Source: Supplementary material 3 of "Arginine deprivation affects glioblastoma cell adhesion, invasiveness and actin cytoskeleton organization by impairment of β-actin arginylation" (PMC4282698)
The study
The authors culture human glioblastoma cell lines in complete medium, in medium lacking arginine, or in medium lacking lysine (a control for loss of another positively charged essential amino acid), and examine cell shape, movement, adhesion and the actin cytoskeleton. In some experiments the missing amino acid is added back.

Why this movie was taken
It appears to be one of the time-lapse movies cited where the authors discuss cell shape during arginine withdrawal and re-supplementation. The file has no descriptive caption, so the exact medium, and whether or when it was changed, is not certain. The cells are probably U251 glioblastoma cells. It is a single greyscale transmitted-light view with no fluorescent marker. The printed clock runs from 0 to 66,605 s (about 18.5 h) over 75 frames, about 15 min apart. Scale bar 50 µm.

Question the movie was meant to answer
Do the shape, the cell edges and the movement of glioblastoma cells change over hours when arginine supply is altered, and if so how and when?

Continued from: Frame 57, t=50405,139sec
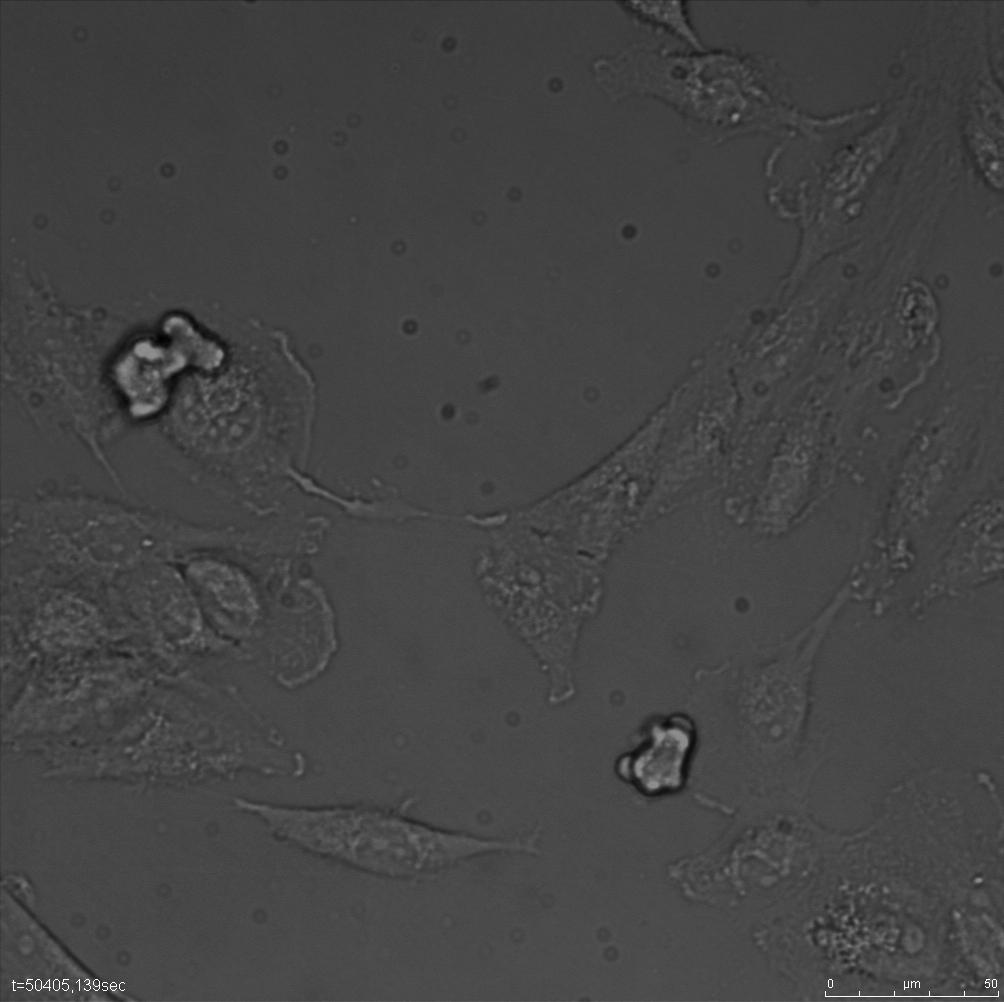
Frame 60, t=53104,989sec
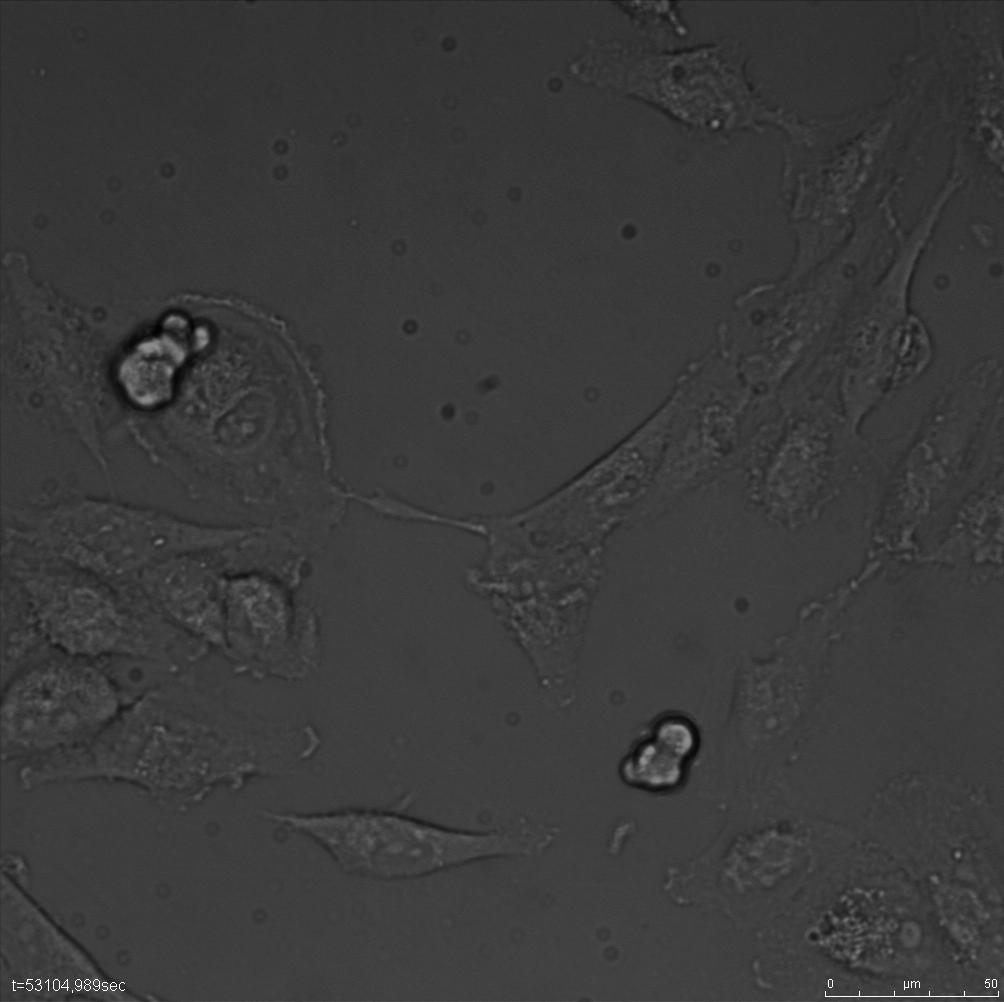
The cells are converting protrusion into small advances, while other bodies contract. The cluster cell's regrown lamella spreads about 10 µm by 870 min, then withdraws sharply by 885 min. Its nucleus moves roughly 10 µm the same way as its body thickens into a dome, probably because myosin pulls the body forward while the front's adhesions release; this cycle therefore yields displacement, which earlier ones largely did not. A neighbour to its lower left also domes, with strained strands opening at the boundary with the cell beside it. Both could still reflatten, as another dome here did.

The fan cells' ruffled rim fades by 855-870 min, then reforms as a long arc from the upper sphere to the bridge, whose base moves outward by about 15 µm as the lamella spreads along it. A cell in the right-hand sheet replaces its curved ruffle with a spindle form and a process about 40 µm long.

The two rounded cells rearrange their lobes, the lower one gathering into a large and a small part. These unsynchronised changes still show no shared arginine effect.

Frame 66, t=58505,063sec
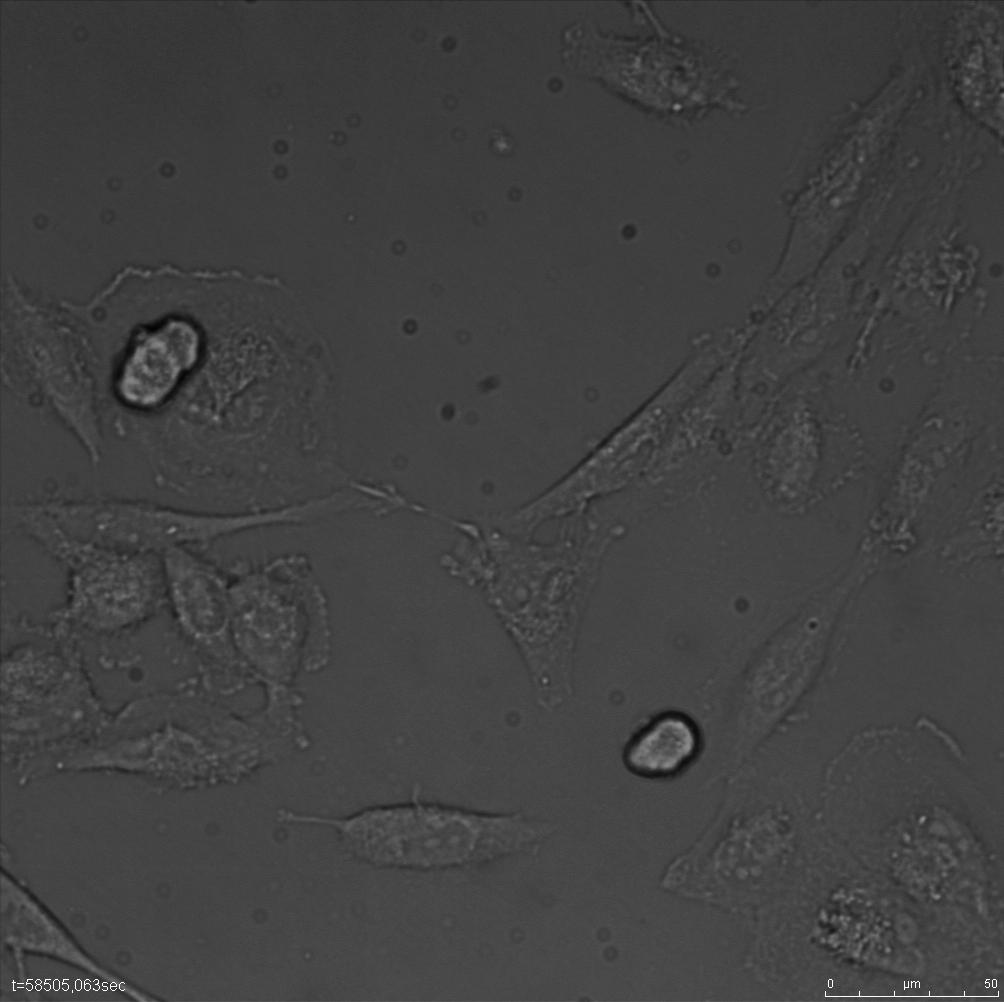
The cell groups are loosening from within as cells contract, respread and protrude into the gaps between them. The cluster's forward dome sends out a ruffled lobe by 900 min, broadens it by 915 min, narrows it to a process by 945 min and ends flatter with a fresh side lamella; the lower-left dome also flattens. Ruffles enter the newly exposed substrate by 945-960 min, probably because lost contact frees those edges to assemble actin. In the right-hand group the central triangular cell is parting from its neighbour: an oval gap opens along their border at 900-915 min as the neighbour narrows into a taut spindle, and strands span the opening by 975 min.

The cluster's upper cell also stretches into a spindle whose tip reaches the bridge base, so the bridge may no longer belong to the fan cells alone. Their outer ruffle fades, briefly returns at 930 min, then gives way to a ragged front about 9 µm farther out beyond the upper sphere.

Farther right, the long-process cell collapses into a granular, fringed body by 975 min, while the top cell drops its contact and withdraws its tail by roughly 20 µm. The spheres' small lobes merge rather than detach, but the lower one's outline also shrinks by about a tenth, so bleb merging need not mean recovery. Protrusion persists without a shared arginine response.

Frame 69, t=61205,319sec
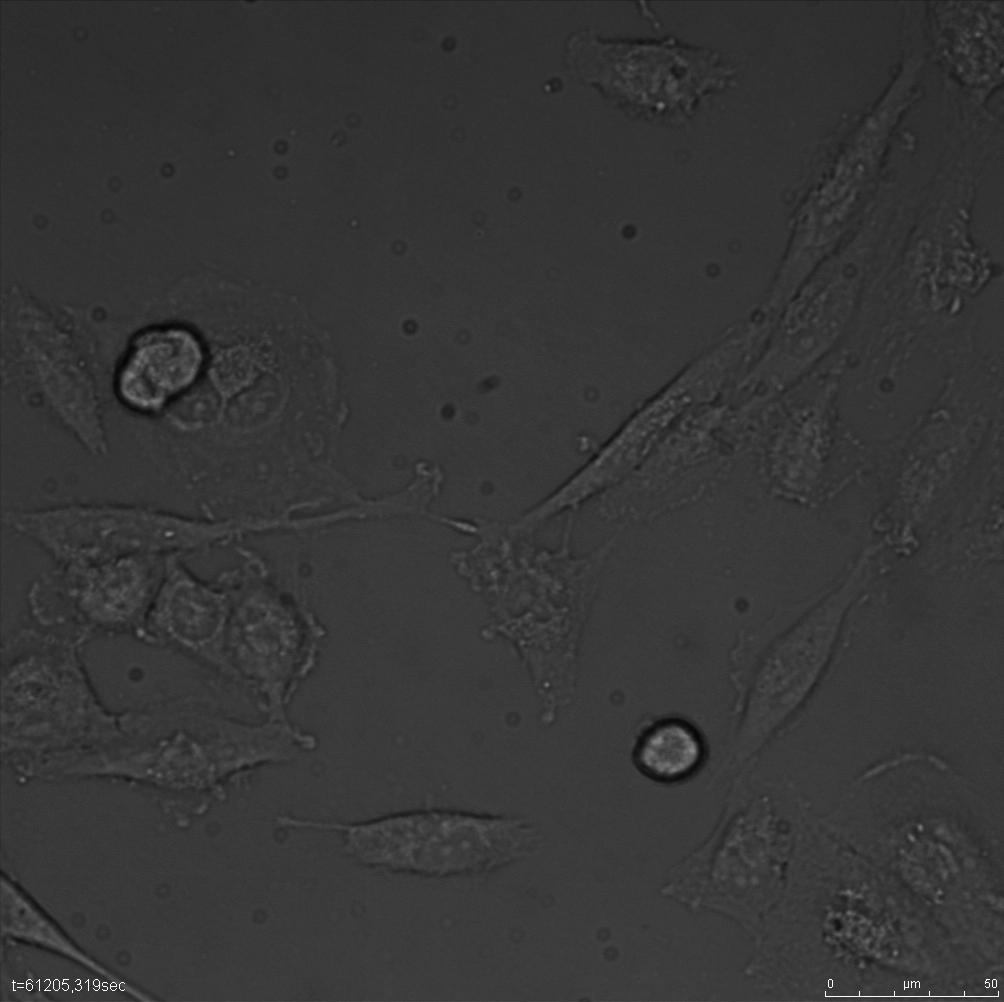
The cells are swapping protrusions for tension along their shared borders, and few bodies travel. The cluster's upper spindle extends along the bridge: its tip begins to ruffle by 1005 min and ends as a curled lobe about 23 µm farther out, probably as actin assembles on an already anchored strand. The strand to the central triangular cell stays thin and straight.

Below it, the forward cluster cell's side lamella breaks into separate ruffled lobes by 990 min, then shrinks to a ragged margin. The small middle cell broadens, while its left neighbour builds a ruffled rim. Ruffles had entered the central gap, but by 1020 min its edges are mostly smooth and concave, so contraction is winning there.

The fan cells' ragged front fades, perhaps as their edge flattens, leaving two abutting nuclei and one granule pool within a single broad lamella. They thus still look like one binucleate body, as fusion or lasting overlap would give. The lower sphere resorbs its bulge and rounds up by 1005-1020 min, yet its outline keeps shrinking, by about 7% here, so this looks more like condensation than a return to health; the upper becomes smoother. Viability is unknown, and a shared arginine response remains unproven.

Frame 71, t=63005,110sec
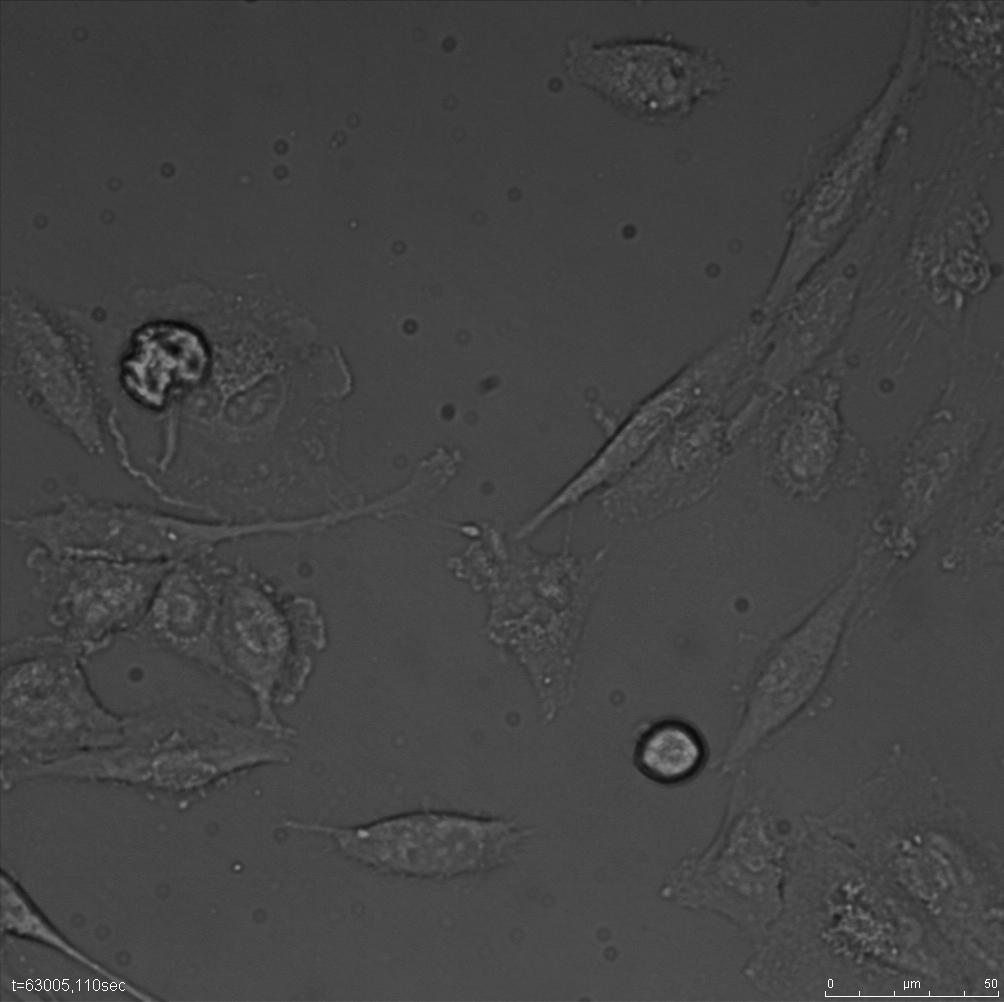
The fan cells are restarting protrusion along edges that had gone flat. By 1035 min a short ruffle and a 15-17 µm ridge appear below the upper sphere. By 1050 min the ruffle has grown into a wavy rim about 45 µm long, reaching the cluster's spindle, and a crescent has risen on the opposite margin. Actin assembly has probably resumed along much of their perimeter, with poorly attached edge folding upward, although the ridge could be a retraction fibre.

The forward cluster cell first pulls its ragged margin in and narrows, then pushes out two ruffled lobes of about 10 µm within 15 min. Its neighbours' thin edges fill the small gap beneath the spindle, whose strand to the triangular cell thins. The granule-rich group's crescent disappears by 1035 min.

The upper sphere changes abruptly: smooth at 1020 min, it is notched and coarsely mottled with dark patches at 1035 min and stays so at 1050 min. So sudden and sustained an internal change suggests degeneration, perhaps late membrane failure of an already dying cell, though nothing here reports membrane integrity. The lower sphere is unchanged. Rapid re-protrusion this late argues against a lasting shared loss.

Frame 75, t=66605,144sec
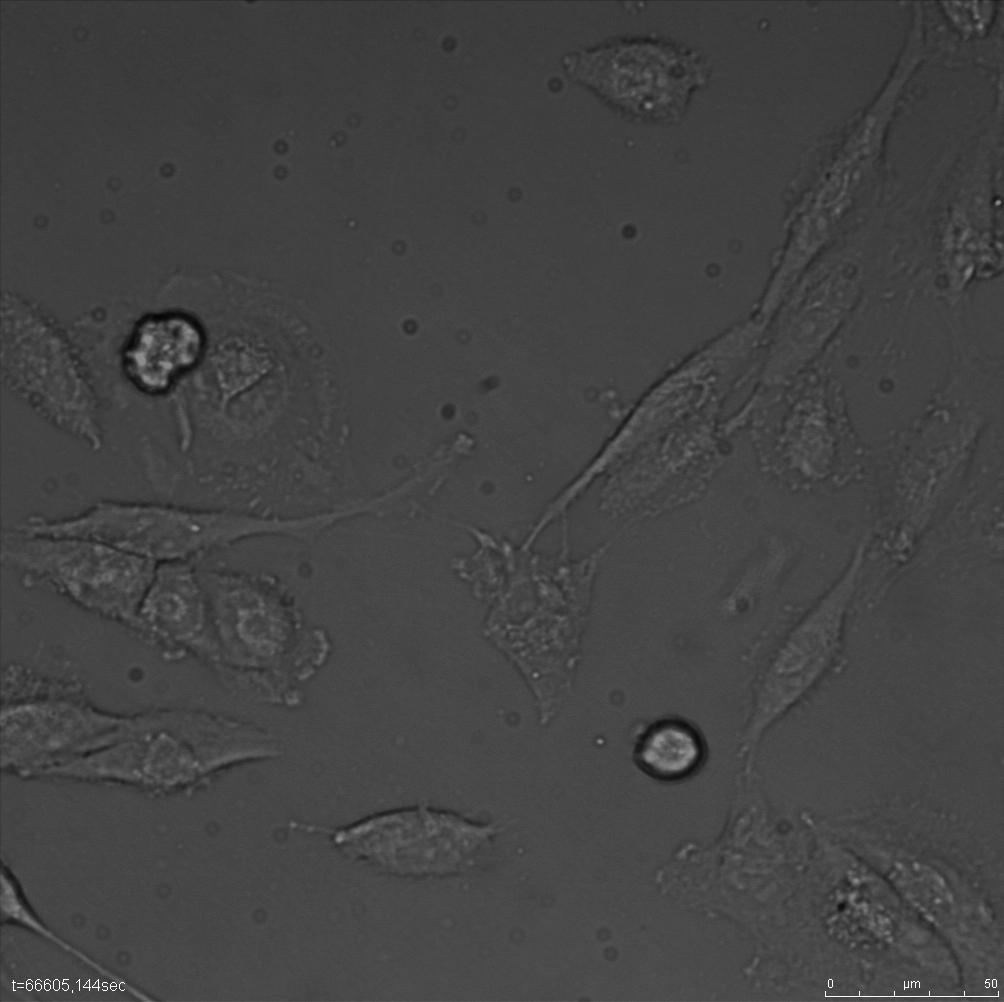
The cluster is splitting in two. The forward cell's lower foot still joins the lower pair at 1050-1065 min, thins to a tether by 1080 min and is free by 1095 min, probably because contraction overcame that adhesion. By 1110 min the tail is largely drawn in and the upper trio packs against the spindle along sharper borders, while the lower-left cell turns from broad to elongated. The forward cell keeps a ruffled lobe facing open substrate.

The fan cells lose their wavy rim by 1065 min but raise a ruffle about 45 µm long on the opposite margin by 1080 min, which flattens by 1110 min. The ridge below the upper sphere outlasts both, so it is more likely a stable fold or retraction fibre than a ruffle.

The upper sphere becomes more compact and still has no confirmed fate; the lower is unchanged. Protrusion, contraction and adhesion turnover thus continue to the end, unsynchronised. No shared arginine-linked change is evident over 18.5 h, though without a known medium or control, a constant effect cannot be excluded.

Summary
These probable U251 cells crawl by building thin, probably actin-driven lamellae whose poorly anchored rims fold into ruffles, while contraction and adhesion release withdraw other edges. At 0 s, broad fan cells carried thick ruffled crescents. Over the first four hours, fronts collapsed and regrew within 15-30 min, often in new directions near neighbours. Two cells became spheres, one by 13,505 s and the formerly vigorous disc-shaped cell about 18,000 s, and neither visibly divided. From about 23,400 s the two fan cells' nuclei abutted inside one shared granule halo, and to the end they behaved like one binucleate body. Their link to the right-hand group broke near 29,700 s, was rebuilt by about 36,900 s, broken by about 41,400 s and rebuilt again by about 49,500 s. From about 54,000 s the right-hand group and the cluster loosened internally, and the forward cluster group separated near 65,700 s. By 66,605 s many cells were spindle-shaped or compact, although the broad two-nucleus body remained beside the upper sphere. Protrusion thus persisted, but the balance appears to have moved toward narrower cells and tension-bearing processes.

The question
The movie answers this only partly. Shape, edges and movement change, but the movie cannot tie those changes to arginine. Comparing 0 s with 21,605 s and 66,605 s suggests a gradual loss of large crescent-rimmed fans and a late gain of spindle and compact cells; individual edge cycles are unsynchronised, but the population can still drift. Ruffled lamellae at 29,705 s and 50,405 s, and a ruffled lobe at the end, rule out complete loss of protrusion. Of the study's two companion movies, whose media are also unstated here, one keeps large ruffled crescents to its end at about 20 h, while the other ends with few cells, compact or elongated, and short knobbly edges. Long imaging alone therefore need not abolish broad ruffles. The trend fits reduced arginine, and in other work arginine deprivation about halved Transwell migration of U251MG and U87MG cells at 48 h (PMC7600648). Crowding, cells entering or leaving, and phototoxicity could also contribute, and no medium change or recovery can be timed.

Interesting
1. Two cells stay rounded for about 13-15 h without visible division. Both bleb; the lower one then becomes smooth while its outline shrinks by roughly a quarter, and the upper one turns coarsely mottled between 61,205 and 62,105 s. Death after prolonged rounding, perhaps from mitotic arrest, fits better than recovery. Arginine loss need not be the cause: elsewhere it did not by itself induce caspase-dependent apoptosis in U251MG cells (PMC7600648). Confidence is high for the rounding, moderate for degeneration, low for its cause. Live DNA imaging with caspase and viability reporters, with and without arginine, would test this.

2. Two separate fan cells come to share one outline and granule pool for over 11 h. Fusion or lasting overlap would both explain it. Confidence is high for the close pairing, low for fusion. Mixing cells with differently labelled cytoplasm and membranes would distinguish these.

3. Links between cell groups break and regrow across tens of micrometres, and lamellae often grow and collapse with little nuclear movement. Tension, weak adhesion or competing fronts may waste protrusion. Confidence is high for the cycling, moderate for the explanation. Paxillin and Rac-reporter imaging with nuclear tracking, during arginine removal and add-back, would test it.

